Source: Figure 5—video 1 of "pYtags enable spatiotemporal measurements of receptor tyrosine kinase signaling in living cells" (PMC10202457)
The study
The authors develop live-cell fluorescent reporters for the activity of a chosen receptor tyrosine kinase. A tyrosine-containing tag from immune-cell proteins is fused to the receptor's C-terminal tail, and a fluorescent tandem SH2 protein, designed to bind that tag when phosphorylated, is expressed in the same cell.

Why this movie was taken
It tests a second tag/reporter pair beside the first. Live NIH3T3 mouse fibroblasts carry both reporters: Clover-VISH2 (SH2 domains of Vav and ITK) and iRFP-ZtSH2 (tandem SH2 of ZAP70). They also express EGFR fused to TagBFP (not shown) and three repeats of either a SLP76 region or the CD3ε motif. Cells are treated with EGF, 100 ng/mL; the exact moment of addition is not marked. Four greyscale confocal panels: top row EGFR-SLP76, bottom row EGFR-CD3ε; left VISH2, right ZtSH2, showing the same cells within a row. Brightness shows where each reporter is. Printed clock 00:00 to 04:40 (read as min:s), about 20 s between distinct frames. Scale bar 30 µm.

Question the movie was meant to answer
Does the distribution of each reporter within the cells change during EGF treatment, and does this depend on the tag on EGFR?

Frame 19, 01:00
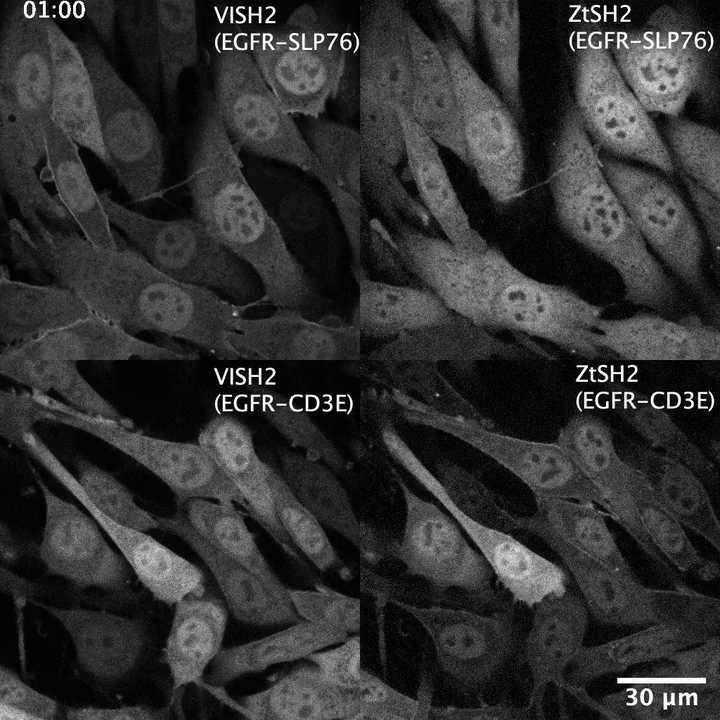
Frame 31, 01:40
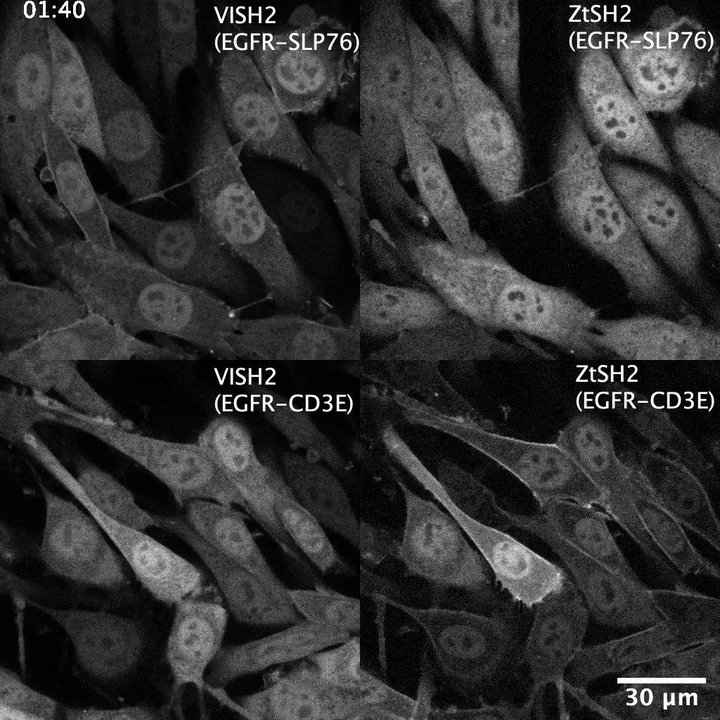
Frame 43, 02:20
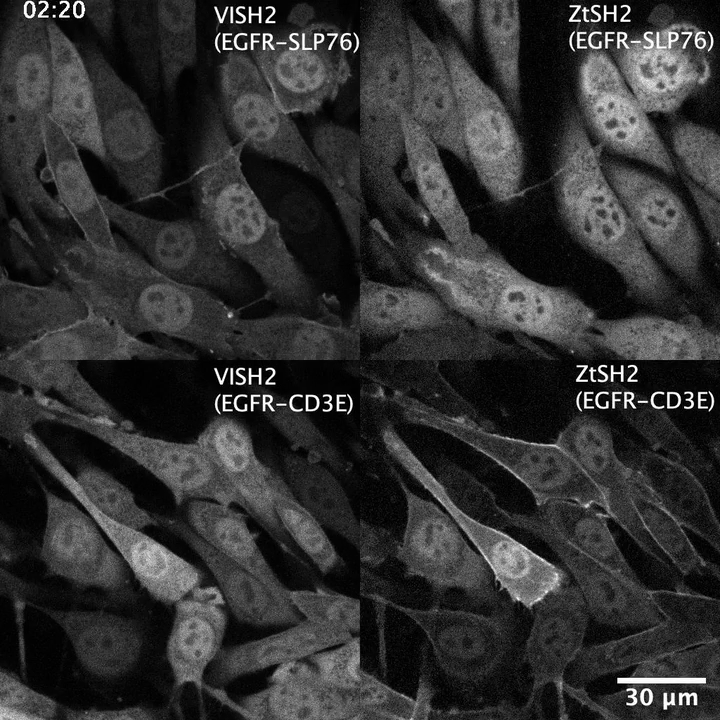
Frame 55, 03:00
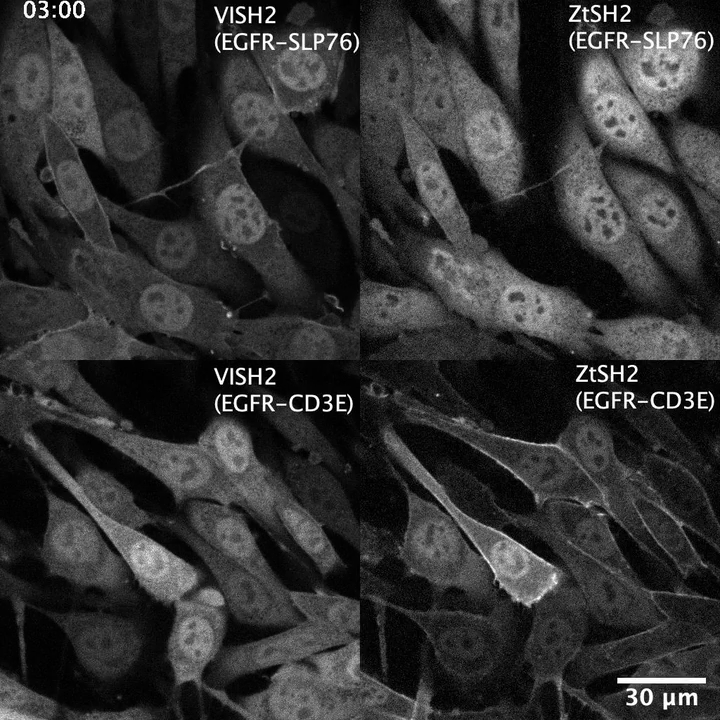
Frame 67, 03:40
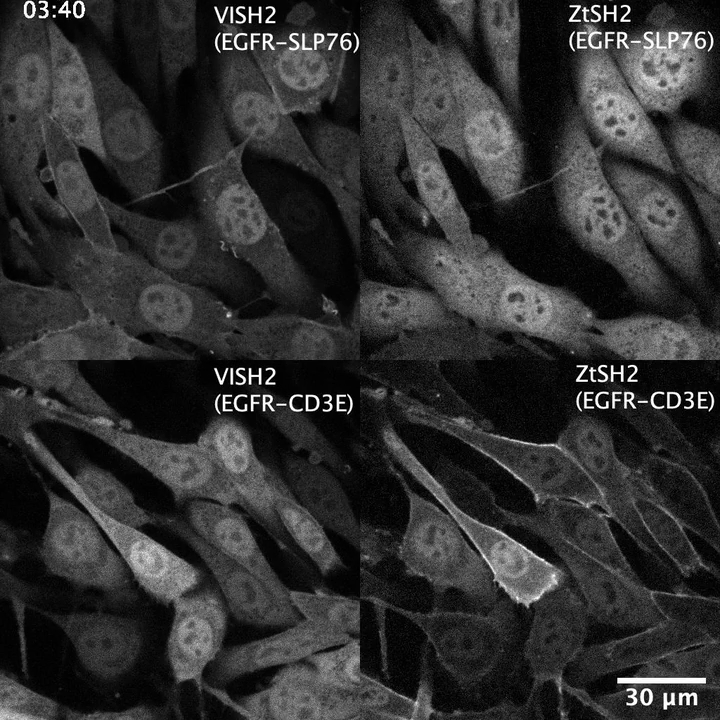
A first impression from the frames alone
The nuclear ZtSH2 pool drains for minutes while nuclear VISH2 hardly moves, although both cytosols are depleted. Seen: ZtSH2 nuclei dim steadily after 01:00, by about a quarter to a half at the end, whereas most VISH2 nuclei stay near their start and stand out against dim cytoplasm. VISH2 in the same CD3ε nuclei does not fall, which argues against focus loss there. Inference: the reporters differ in nuclear export or passive pore passage, or VISH2 is held by nuclear partners. If so, the nucleus is a slow buffer for one reporter and an almost closed store for the other, and a cytosol-only readout would give different kinetics and dynamic ranges for the same receptor activity.

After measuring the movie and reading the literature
One reporter leaves the nucleus, the other stays
In these fibroblasts after EGF, the ZAP70-based reporter slowly left the nucleus as it was pulled to the cell membrane, while the Vav/ITK-based reporter largely stayed in the nucleus even though its cytosolic pool fell; in one cell both behaviours were seen in the same nucleus.

What is untested comes first: no nuclear photobleaching and no fluorophore swap exist here, so why the two reporters differ is open. That they differ is well seen.

When EGF activates its receptor, cytosolic reporter is captured at the membrane; the nuclear share must leave through the pores before it can join. In EGFR-CD3ε cells ZtSH2 fell in 10 of 10 tracked nuclei, by about a quarter or more in 9, while VISH2 in the same 10 did not fall. In EGFR-SLP76 cells VISH2 nuclei ended at 0.95-1.02 in 6 of 6 cells whose cytosol had dropped to 0.73-0.90; ZtSH2, which does not bind there, stayed flat in those nuclei. Each row thus controls for focus, and the flat ZtSH2 excludes iRFP bleaching.

VISH2 cytosol is depleted less, so I fitted each nucleus to its own cytosol: 0-0.07/min for VISH2 (6 cells) against 0.28-1.6/min for ZtSH2 (7 of 8 cells, one unusable). The strictest test is one cell in Figure 5-video 2 in which both respond: VISH2 nucleus 0.95 with cytosol 0.65; ZtSH2 nucleus 0.68 with cytosol 0.53, about tenfold in rate. In Figure 1-video 1, 5 of 5 measured responding ZtSH2 nuclei drained and partly refilled after gefitinib, and one non-responder stayed flat.

Evidence against a fixed tenfold gap: ZtSH2 drained at only 0.13-0.19/min in Figure 1-video 1, about twice the fastest VISH2 cell (0.071); the Figure 5-video 2 fit needs a neighbour reference; the VISH2 nucleus is dimmer by 12:10 in Figure 5F. mScarlet-ZtSH2 in HEK cells decided nothing.

Inference only: size alone predicts the opposite order, so retention, surface properties, oligomers or assisted exit are candidates.

The source paper quantifies cytosol only; I found no mention of nuclear reporter pools in the parts read. Figure 5F pictures the contrast without comment. The first reader's idea that cytosol-only readouts would give different kinetics is not supported: normalised EGFR curves for both reporters overlap. An effect on amplitude is untested.

Protein-specific slow nuclear exchange of fluorescent fusions is a known kind of behaviour. I opened no paper besides the source, so this is a modest caveat for these two constructs in NIH3T3 cells, no wider.

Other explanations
1. iRFP bleaching: about 3%. ZtSH2 in SLP76-row nuclei is flat (0.96-1.04, 6 of 6); Fig 1-video 1 non-responder flat, responders refill.
2. Focus change as main cause: about 3%. VISH2 in the same CD3ε nuclei does not fall (10 of 10); the step near 01:00 may add a few per cent.
3. VISH2 nucleus has less reason to fall because its cytosol is less depleted: about 10% as full explanation. At equilibrium with its cytosol it would have lost about 15% (main movie) and 35% (Fig 5-video 2); it lost 4-5%.
4. Fluorophore (Clover vs iRFP) rather than SH2 domains: untested; about 30% as a contributor. mScarlet-ZtSH2 in HEK: nuclei to 0.78, 0.76, 0.90 with unresolved bleaching; undecided.
5. VISH2 held by nuclear partners versus slow to cross: cannot be separated; about 45/55.

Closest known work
Nearest known paper opened: PMC10202457, the source. It pictures the contrast (Fig 5F) but measures cytosol only; left as new are the nuclear measurement and the same-nucleus rate comparison. It is the only paper I opened, so novelty against other literature is weakly tested.
Seen only as search abstracts, not opened: PMC12356409 and PMC11741313 (pYtags in Drosophila; nuclear handling unknown to me); PMC11871455 (kinase reporters enlarged to limit confounding diffusion through the nuclear pore; same general lesson, other reporters); PMC9437005 and PMC3928296 (size and charge in pore passage).
Searches on ZAP-70-GFP and on Vav/ITK SH2 nuclear import returned no match.

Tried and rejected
A check: some cytosol discs fell outside cells or on nuclei (SLP76 F; CD3ε H, I) and gave meaningless fits; SLP76 J and K gave 0.68 and 0.52/min, but their cytosol was little or not depleted (0.96, 1.09), so they do not inform the rate. SLP76 E gave 0 because its nucleus rose (1.05); it was left out of a check, which works in favour of no side. A check: CD3ε H unusable (10/min at bound). Raw Fig 5-video 2 intensities carry a focus/exposure rise; the bleach-free N/C ratio agrees in direction but the ZtSH2 ratio only drifts from 1.36 to 1.29, because its cytosol keeps falling. A check: cytosol regions left two of three HEK cells, so N/C there was discarded. Nuclear drain as cause of the slow second phase of clearance: rejected, mass balance predicts the opposite sign (inference).

